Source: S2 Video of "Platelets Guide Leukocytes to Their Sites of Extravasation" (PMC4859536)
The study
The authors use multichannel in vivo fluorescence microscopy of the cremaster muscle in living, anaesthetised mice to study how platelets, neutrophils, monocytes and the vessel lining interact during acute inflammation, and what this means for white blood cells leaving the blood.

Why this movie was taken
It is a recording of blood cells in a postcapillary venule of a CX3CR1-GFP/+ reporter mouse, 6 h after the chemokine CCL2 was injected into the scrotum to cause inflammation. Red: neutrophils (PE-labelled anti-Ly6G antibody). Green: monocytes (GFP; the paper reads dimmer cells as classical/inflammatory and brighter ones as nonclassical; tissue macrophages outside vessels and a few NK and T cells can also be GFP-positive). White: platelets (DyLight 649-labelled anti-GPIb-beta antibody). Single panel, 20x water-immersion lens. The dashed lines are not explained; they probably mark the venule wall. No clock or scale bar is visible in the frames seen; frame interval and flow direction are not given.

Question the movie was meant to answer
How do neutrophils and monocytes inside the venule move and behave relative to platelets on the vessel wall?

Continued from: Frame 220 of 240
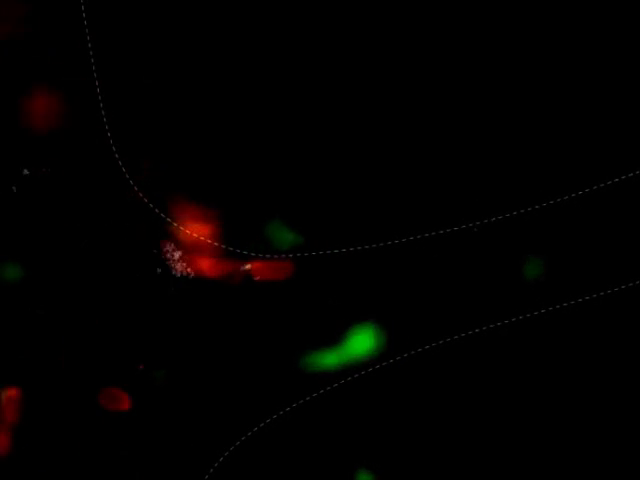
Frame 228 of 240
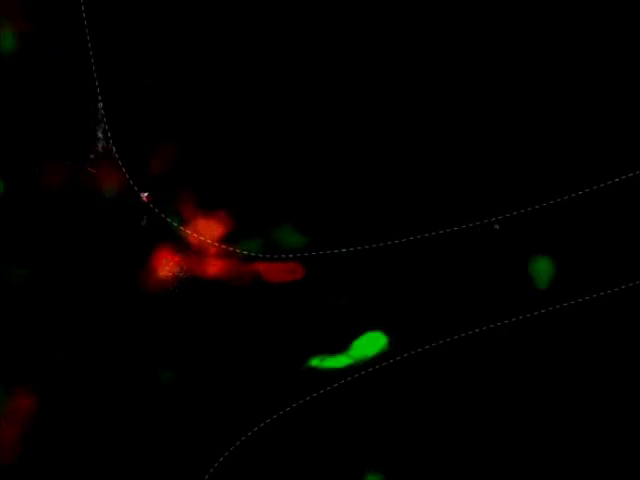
A neutrophil has again come to rest, or at least slowed, on the platelet-bearing end of the held row, so this site keeps meeting passing cells. A neutrophil carrying platelet specks first appears nearby in the wider vessel, and one then lies directly over the former network. These may be the same cell, but the gap is too large to tell. Its hold could involve platelet P-selectin and PSGL-1, or integrins on the endothelium; earlier arrivals here did not stay.

The network was still dense just before this cell arrived and then thins to specks across it. The monocyte sharpens further, so focus probably contributes, but the neutrophil may also have covered or displaced platelets.

Further along the wider vessel's wall, a streak of platelets appears, either newly attached or newly in focus. The small platelet and Ly6G spot nearer the junction remains, consistent with an adherent fragment or tether.

On the tissue side, a separate elongated neutrophil reappears after the blur, turned and farther from the wall line by very roughly half a cell diameter. If it is the one that broke away, it is probably migrating into the tissue. The faint GFP signal beside the upper neutrophils is in its long-held place, so it marks a stationary cell. The oval neutrophil lower down leaves, while the crawler and bright monocyte shift essentially with the tissue.

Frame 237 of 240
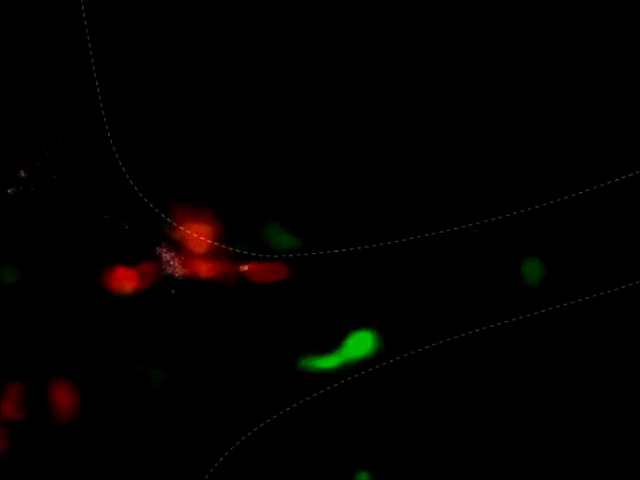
The neutrophil that settled on the junction platelets is letting go, while the platelets stay behind on the held row. It first backs off about half its diameter into the wider vessel, exposing platelet specks between it and the row. It, or a successor, then lies about a full diameter away beyond tissue drift, with a dim process pointing back toward the platelets. If this is one cell, it suggests slow rolling or crawling with a trailing uropod or tether. A second neutrophil seen nearby midway could instead have joined it, making the "process" another cell. My suggestion that it displaced the platelets now looks less likely.

The network and the spot at the crawler's contact brighten as the monocyte softens and branch-wall platelets fade, so refocusing probably explains this. The platelet streak further along the wall disappeared earlier, in similar focus, suggesting brief attachment. Lower down, other neutrophils appear, probably in transit. The crawler makes no clear advance, and the bright monocyte stays fixed.

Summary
In inflamed postcapillary venules, selectins slow leukocytes, then chemokine-activated integrins hold them and let them crawl toward exit sites. Here most neutrophils in the wider vessel pass or turn over, while a smaller group stays where the branch opens, from frame 1 to 237. Platelets recur at this site; their fading and return largely tracks focus, but a dense clump at 57 and 66 is not matched later, and a drop at 83–87 comes without blurring. The branch-wall platelet deposit breaks up at 70 as a neutrophil appears there and never regains its size. That neutrophil slows on the branch wall, crawls toward the junction with a trailing Ly6G-rich knob (91–117), then stalls behind a held neutrophil, with a platelet spot at their contact (130–237). Other neutrophils meet the junction platelets and leave (138–156, 211–220, 228–237). A moderately GFP-positive cell arrives around frame 138, holds still, moves to the platelet-bearing end by 194 and is not visible at 198. The bright elongated GFP-positive cell never crawls. On the tissue side of the wall line, one neutrophil draws out and separates from the cluster (186–198); a cell there lies farther out at 224–233. Crossing of the wall itself is not seen. Only 54 distinct images fill the 240 frames, at an unknown interval, so real durations are unknown and fast contacts can be missed.

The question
Partly answered. Neutrophils pass, slow briefly, stay held or crawl, and they repeatedly meet platelets at one junction. Contact or overlap there is often short: neutrophils piled against the platelets at frame 138 are gone by 156, and another is backing away at 237. Some held neutrophils keep platelet signal (100, 138, 198), but it may lie on them or on the endothelium beneath. Platelets can also go when a neutrophil does (44–49) or as one passes (70–74); sweeping, uptake and chance loss are not separated. Neutrophil, GFP-positive cell and platelets meet together briefly (40, 143). Crawling does not need visible platelets (91–109). One GFP-positive cell, possibly a classical monocyte, reaches the platelets (194), then disappears (198). These frames suggest platelet-rich meeting points, but single-plane imaging, changing focus and no blocking treatment leave cause untested.

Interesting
1. The crawler stops behind another neutrophil with a platelet spot between them (130–237). Platelets could bridge them, or the neighbour could block the path. The stall is well supported, the bridge is not. Fast 3D imaging, with P-selectin, PSGL-1 or Mac-1 blocked after the stall, would test this.

2. Arrivals repeatedly slow at the junction corner (53, 138, 211, 228). Disturbed flow, local endothelial adhesion molecules, held neutrophils, platelets or the stationary GFP-positive cell at this wall could each create this site. I am moderately sure the site is favoured, but not why. Tracer-bead flow maps, ICAM-1 and P-selectin staining, and platelet or neutrophil depletion would help separate these.

3. The bright elongated GFP-positive cell shifts only with the tissue throughout. In other venules nonclassical monocytes patrol at roughly 9–17 µm per minute [PMC5742122], so this may be a paused monocyte or a perivascular macrophage. Its immobility is clear over this recording, its identity is not. An intravenous CD45 antibody, macrophage markers and 3D endothelial imaging would show which.

4. The neutrophil that separates outside the wall line (186–233) may be leaving the venule beside the platelet-bearing cluster. Its separation is clear, but its depth is not, and one cell cannot link exit to platelets. A labelled endothelium in 3D would show where and when it crossed.

